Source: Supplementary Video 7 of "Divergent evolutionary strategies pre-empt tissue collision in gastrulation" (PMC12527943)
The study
The authors compare gastrulation across fly species and, in Drosophila melanogaster, disrupt the cephalic furrow, a transient epithelial fold at the head–trunk boundary, to ask what it does.

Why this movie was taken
To view treated and control embryos from the ventral side, by two-photon imaging of a membrane marker (grey cell outlines). There are two segments, each with two stacked panels of different embryos. Segment 1: embryos carrying Opto-DNRho1, a light-activated tool that locally inhibits actomyosin contractility. Cyan squares mark the illuminated regions on both sides, over the cephalic furrow region; top Sham-DNRho1 (0% laser), bottom Opto-DNRho1 (0.1% 405 nm laser, repeated every 180 s). Segment 2: control (top) and btdAX mutant (bottom); btd encodes a transcription factor needed for cephalic furrow formation. The caption gives the marker as 3xmScarlet-CaaX; a related figure gives Gap43-mCherry for segment 2. White lines, drawn by hand, mark the ventral midline. Anterior appears to be left (inferred from the squares). Time is relative to gastrulation onset; the first frame reads 00:09 (hr:min), where a minus sign may be cropped, and the last 01:12:00 (hr:min:sec). Each segment has its own clock. Scale bars 30 µm.

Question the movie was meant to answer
How do the ventral surface and midline of treated or mutant embryos compare with controls over time?

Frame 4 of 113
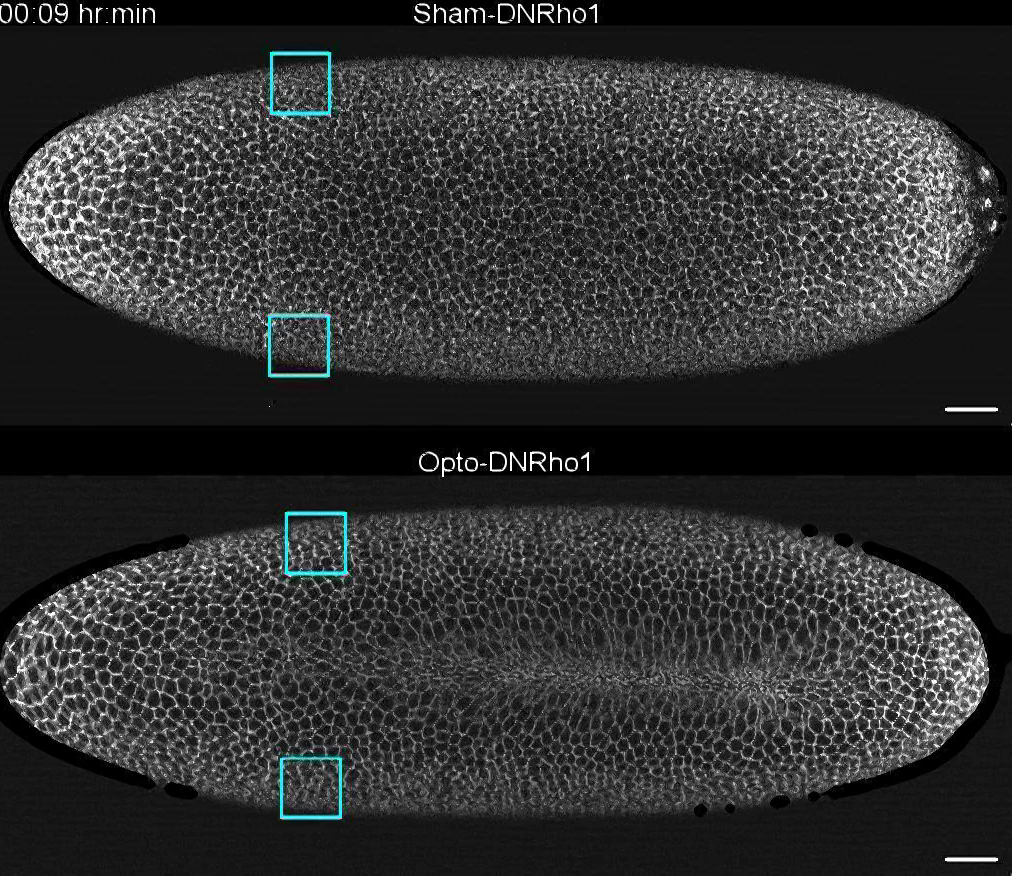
Each embryo is a single-layered epithelium of several thousand cells around the yolk, seen here from its ventral side with the membrane marker outlining each cell. At gastrulation, ventral mesoderm precursors normally use Rho1-driven actomyosin to shrink their apices and fold inward as the ventral furrow. At about the same time, the cephalic furrow folds in at the head–trunk boundary, just before mitotic domains expand in the head and the germ band extends from the trunk. The experiment asks what happens to the ventral surface and midline when that fold is blocked, here by recruiting dominant-negative Rho1 on both flanks.

The two embryos are not at the same step. The sham embryo still has a nearly even mosaic of cells with no ventral furrow, and the rounded cells at its posterior tip are probably pole cells. In the Opto-DNRho1 embryo, mesoderm cells along the trunk midline have already constricted into a dense strip, and their neighbours are stretched toward it, as expected if they are being pulled. Contractility therefore persists outside the illuminated squares. This difference probably reflects staging rather than treatment. Neither embryo shows a clear cephalic furrow within the squares, and the Opto midline is still fairly straight.

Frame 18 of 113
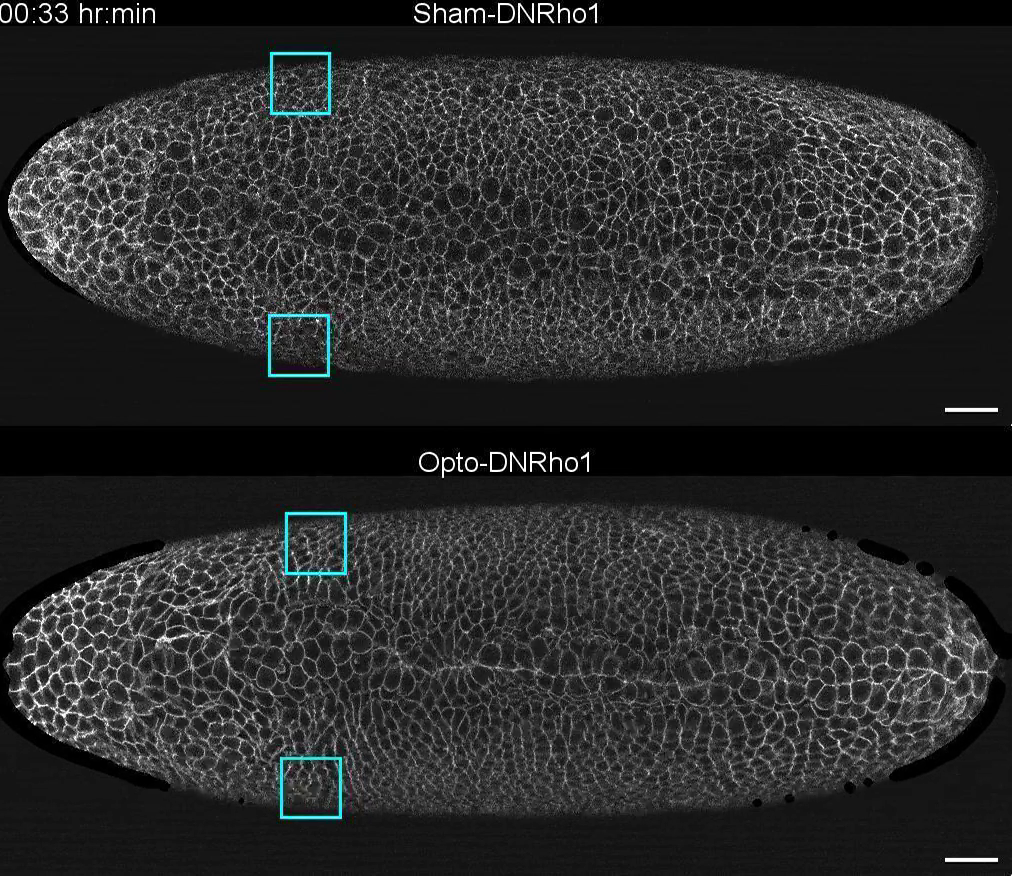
Both embryos internalize their mesoderm over this interval, then begin rearranging and dividing the ectoderm left outside. The clock runs through zero, so the earlier frame was at −9 min. The sham's lag was brief: its apices constricted by about −3 min, and by 6–9 min both furrows were closing, with flanking cells stretched toward the midline. Flank illumination therefore does not stop ventral furrowing. By 12 min the left and right ectoderm meet in a seam.

The sham also pulls tissue together at the head–trunk boundary. Between 6 and 12 min, cells on both flanks converge and curve toward a transverse line between the squares, while Opto cells there stay evenly spaced. This is probably the cephalic furrow forming with closed lips; in this study's lateral recordings of the same sham treatment, the fold shows in cross-section but hardly as a surface groove. The crease farther forward in both embryos is more likely anterior midgut.

Pole cells leave the sham's ventral view, and posterior cells slant and change neighbours, consistent with germ-band extension. Large, round cells, probably in mitosis, line the sham midline from about 18 min, so its seam is hard to follow by 27 min. Opto's seam remains visible at 33 min, when similar rounding is only beginning, so Opto may be running late. Both seams are mildly wavy, without excess bending in Opto.

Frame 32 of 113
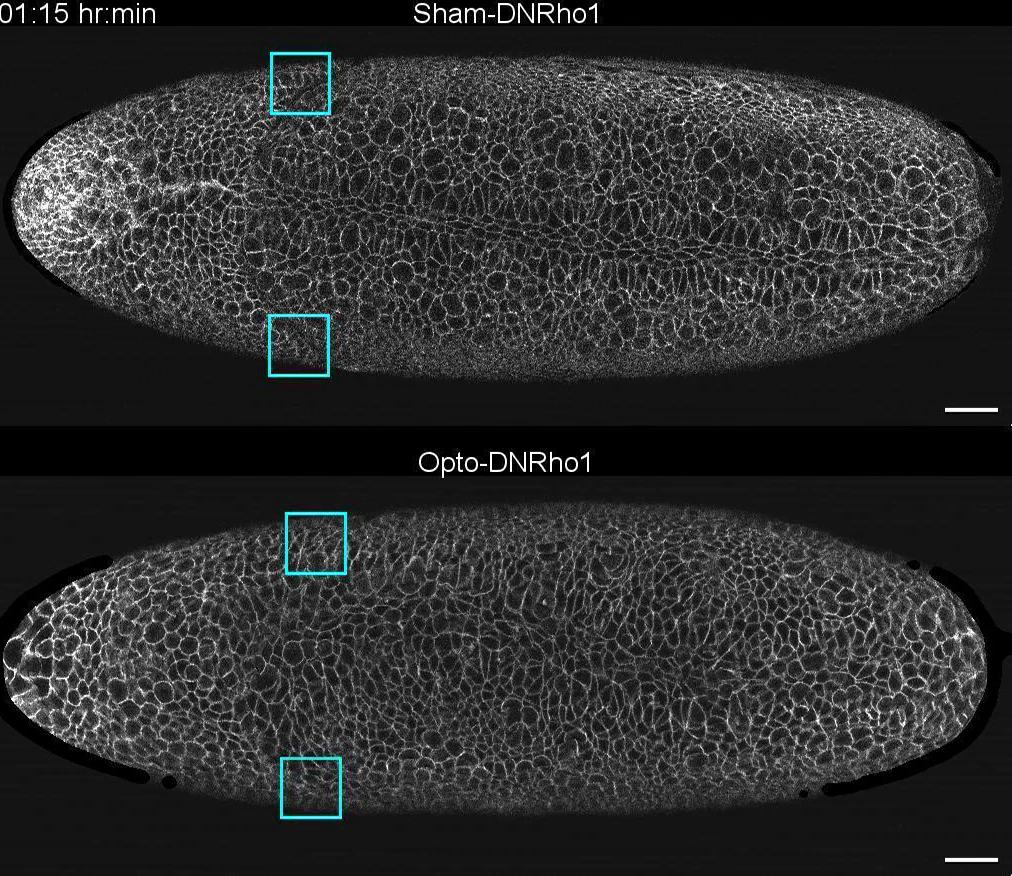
The ectoderm passes from its first divisions into a patterned ventral surface, with the sham ahead of Opto. The sham's rounded midline cells give way by 39–54 min to a narrow strip of thin cells running obliquely but smoothly along the trunk. These are probably mesectoderm daughters aligning after mitosis, which would explain why the seam was briefly lost. Neighbouring cells stretch across the body axis, and by 69–75 min many large, round cells lie farther out, suggesting another mitotic wave.

The sham's head cells become small and crowded, as expected after division, and a longitudinal cleft persists behind them from about 54 min, possibly an early stomodeum.

In Opto, a row of round cells replaces the seam only at about 39–48 min, some 15 min after the sham's, so the treated embryo is probably delayed. That row is still nearly straight. From about 63 min faint lines of thin cells reappear near the midline, and following the tissue from the straight row shows the trunk midline starting to bow toward one flank by 75 min, about twice as far as the sham's. The bend therefore probably begins during germ-band extension, after the mesoderm is inside, although the strip is still faint and its course uncertain.

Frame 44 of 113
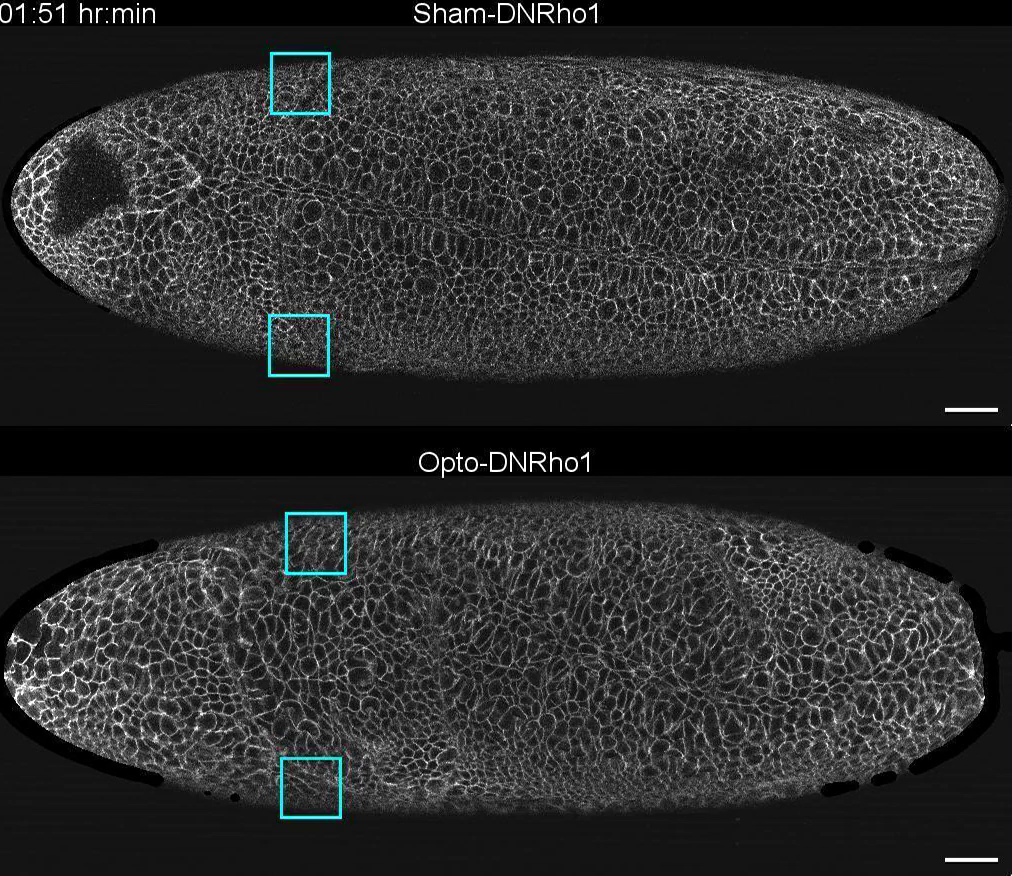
The Opto-DNRho1 midline is now clearly bent, while the sham's stays smooth at the same time. By 87–99 min a strip of thin cells, flanked by cells stretched across it, crosses the Opto trunk obliquely from near one flank, dips toward the other and turns back toward the posterior pole. Following the tissue shows it bowing roughly three to six times farther, relative to its length, than the sham's midline, traced at 93–99 min. This is the first time-matched difference, though Opto's delayed development, light stress or some rolling may contribute.

Behind Opto's head an arched boundary develops between the squares. It may be the closed mouth of a late head–trunk fold, because this study's lateral recordings of the same treatment show a deep fold there with little surface opening. Patches of small cells flank larger, stretched ones.

The sham opens a deep pit in its ventral head between about 87 and 93 min, most likely the stomodeum (future foregut), which normally invaginates at about this stage. The crowded, intensely outlined cells there at 75 min may have been its primordium narrowing their apices; the patch goes dark probably because the tissue has sunk below the imaged surface. The earlier cleft behind it fades. Opto shows no comparable opening. In the sham trunk, large round cells become fewer, as expected when a mitotic wave finishes.

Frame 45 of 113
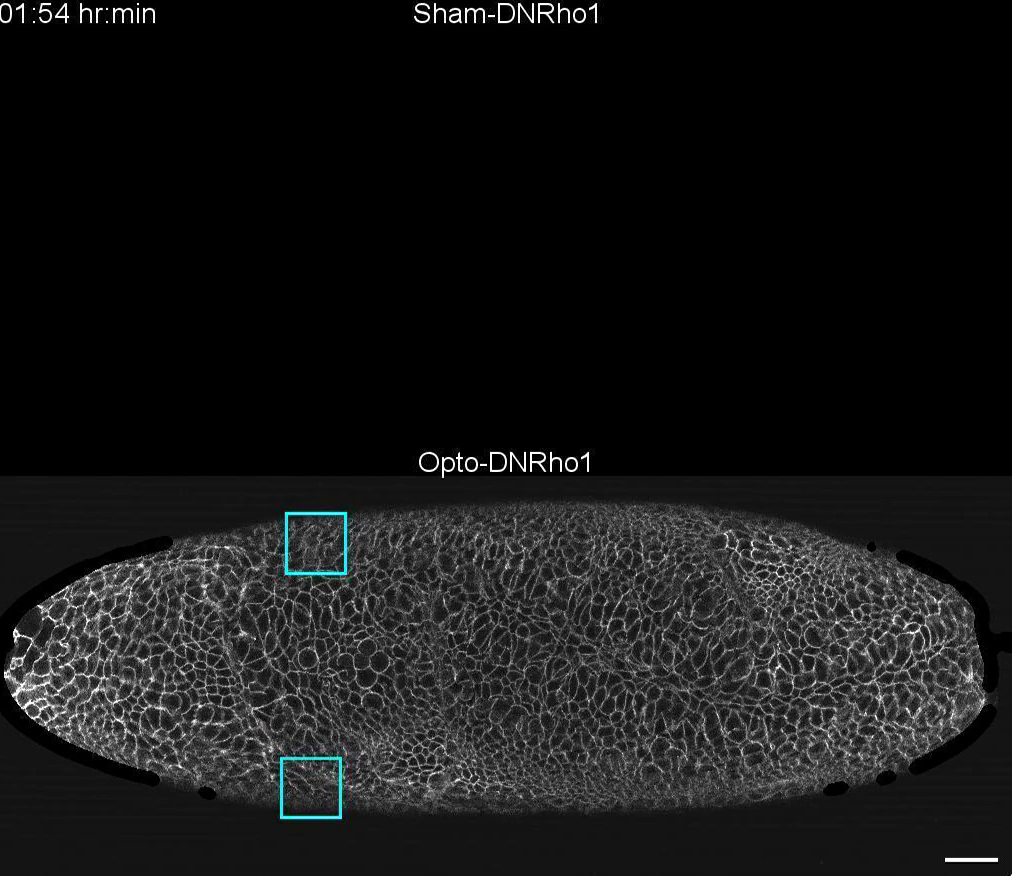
The Opto-DNRho1 ectoderm is still remodelling slowly. Just behind the arched boundary, between the illuminated flanks, several cells now look larger and rounder than they did 3 min earlier, probably because they are rounding up for mitosis. Neighbouring cells rounding together would fit a local mitotic domain. In other work, head mitotic domains and germ-band extension compress the head–trunk boundary, and the cephalic furrow helps absorb that compression [PMC12527948], but no division is resolved here.

The arched boundary, the two patches of small cells and the bent midline strip in the trunk all persist, so they are stable tissue features rather than flicker. Because the strip heads toward one flank as it runs forward, the rounding cells in the middle of the view are probably lateral rather than midventral ectoderm. No sham-like stomodeal opening appears.

The sham recording ends at 111 min, so its blank panel says nothing about that embryo's health. From here, Opto has no time-matched control, making any further delay harder to separate from distortion.

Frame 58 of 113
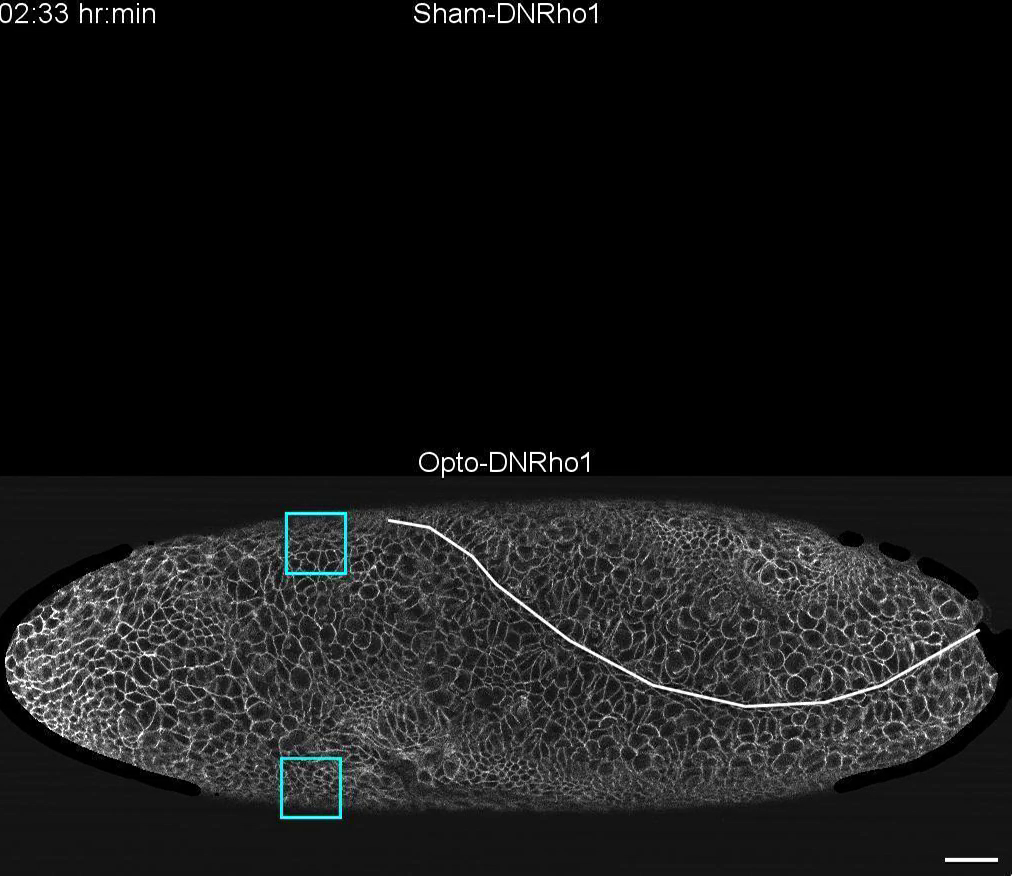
The Opto-DNRho1 embryo holds its strongly bent midline without straightening. The trace drawn by 147–153 min leaves one flank just behind an illuminated square, sweeps across more than half the visible width and curves back toward the posterior pole, bowing about one fifth of its length. Following the same tissue shows almost the same bow at about 114 min, so the distortion is stable by now rather than still growing. Rolling alone cannot produce it: corrected for the embryo's round cross-section, the front of the line lies about 65° to one side and the rear trunk about 20° to the other, whereas a rigid roll would shift both by the same angle. Unequal tissue flow is likelier, perhaps because head divisions and germ-band extension compress tissue without a furrow to absorb the strain.

Large, round cells at the anterior tip around 132 min give way to smaller, crowded ones, consistent with division, while many trunk cells become rounder and the arched boundary fades. Cells also converge around a dark recess on the opposite flank, possibly a local fold. Because the midline's front reaches the flank, the "missing" stomodeum may simply be out of view.

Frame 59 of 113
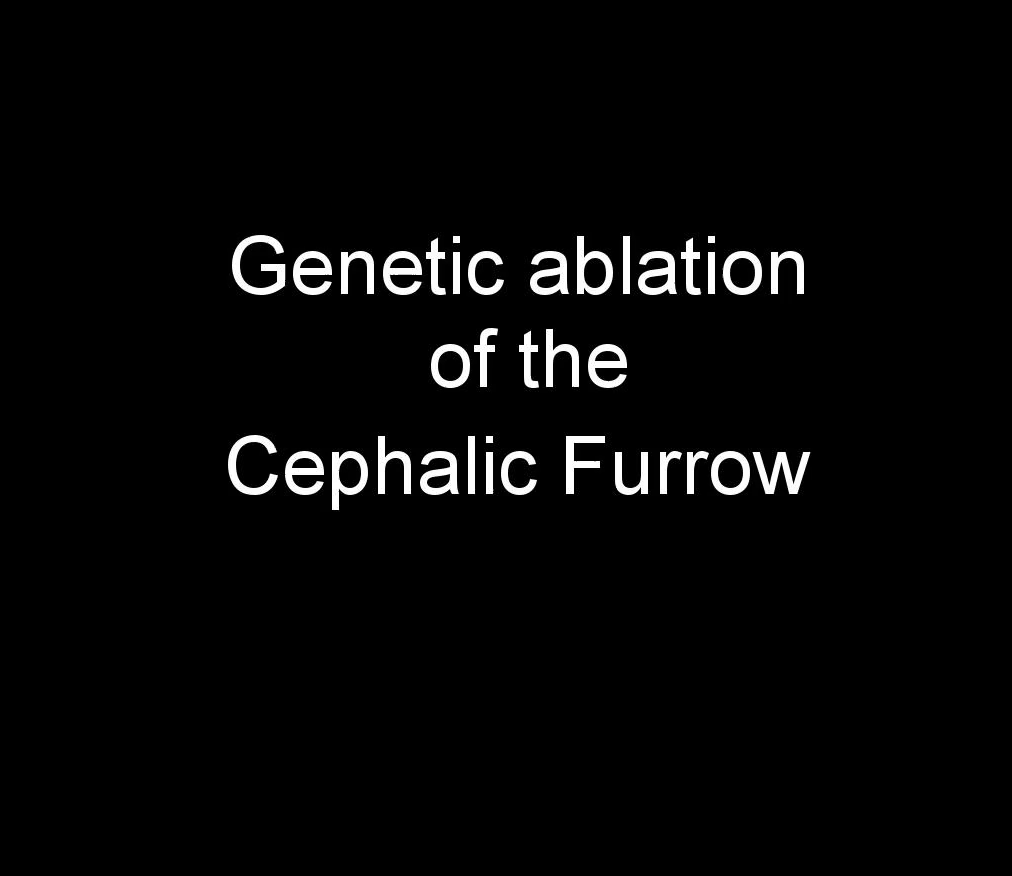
No embryo is visible here: the movie turns from blocking the cephalic furrow with light to removing it genetically, so the Opto-DNRho1 embryo's last observed state is the strongly bent midline at 153 min.

The next test attacks the fold at a different level. Opto-DNRho1 blocks the contractile machinery in illuminated cells, whereas loss of btd should act earlier. In other work, Btd and Eve together specify the row of initiator cells that shorten and start the fold. "Ablation" here means losing the fold, not killing cells.

The mutant needs no activating light, so a bent midline there would argue against light stress or local Rho1 inhibition as the sole cause. It would not be perfect proof, because btd also patterns head segments. A control imaged over the same stages could also help separate distortion from delay, which the first segment could not do at late times.

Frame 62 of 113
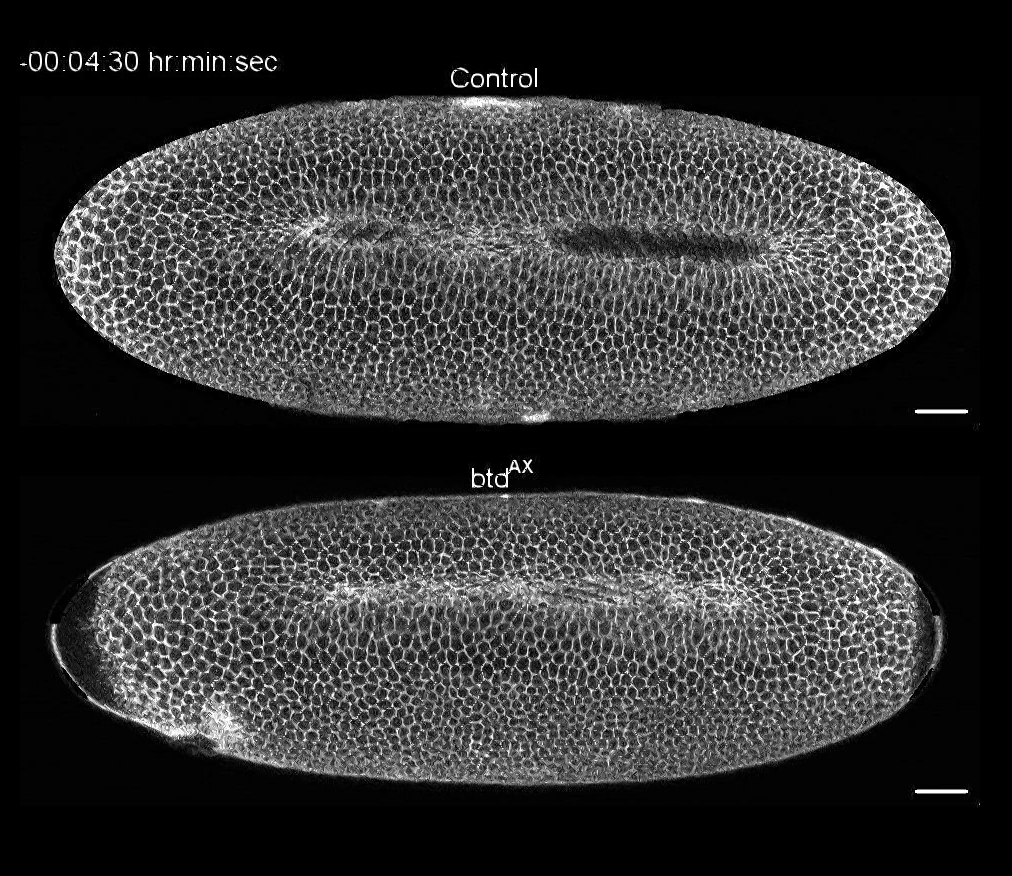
Both embryos are starting to fold their mesoderm inward, so losing btd leaves early ventral furrowing intact, as expected for a head-patterning gene. The control is slightly ahead. Much of its posterior trunk mesoderm has sunk below the imaged surface, leaving a long dark trough with a smaller depression farther forward, and flanking cells are stretched toward it. In the mutant, mesoderm apices form a dense strip, with cells drawn out along the body axis but no open trough and less stretching beside it. The sham showed a similar brief lag, so a few minutes' difference in staging is a likelier explanation than weakened contractility.

Both midlines start nearly straight, which gives a baseline for any later bending. The mutant's lies closer to one flank, probably because the embryo is slightly rolled, so curvature will be more informative than position. Neither embryo shows a clear cephalic furrow from this side yet. A bright, disturbed patch on the mutant's anterior flank could be local damage and should be watched.

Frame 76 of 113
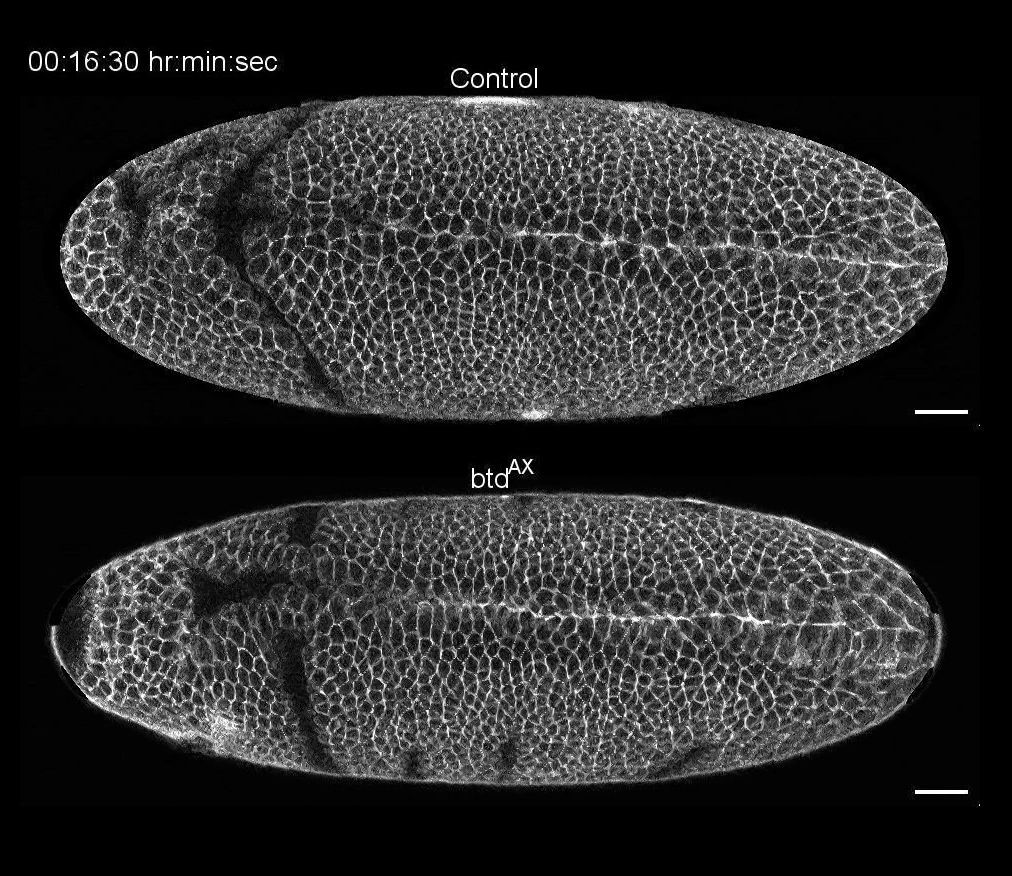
The control builds its cephalic furrow early and actively, while the btd mutant folds late and irregularly. In the control, a narrow groove is present on one flank by −1.5 min, is visible on both by 3 min, and reaches the ventral midline by about 9 min. It then widens as large, round cells appear in the head, probably entering mitosis.

The mutant shows no matching groove through 6 min, although its ventral furrow closes along most of the trunk at least as quickly. A slit opens near the head–trunk boundary on one flank by about 9 min and on the other by about 12 min, and both widen into gaps. In other work such late folds in btd mutants are passive buckles, caused by head mitoses and germ-band extension compressing the tissue [PMC12527948]; a residual cephalic furrow remains possible here.

Smaller dents along one trunk flank are less telling. In this study's lateral views, control embryos also form transverse dorsal folds in the trunk that spread down the sides, and the slightly rolled mutant shows more of that flank.

Both seams remain nearly straight, so losing the early fold has not yet bent the midline. The control's separate opening ahead of its cephalic furrow supports the earlier anterior-midgut reading of the sham and Opto crease.

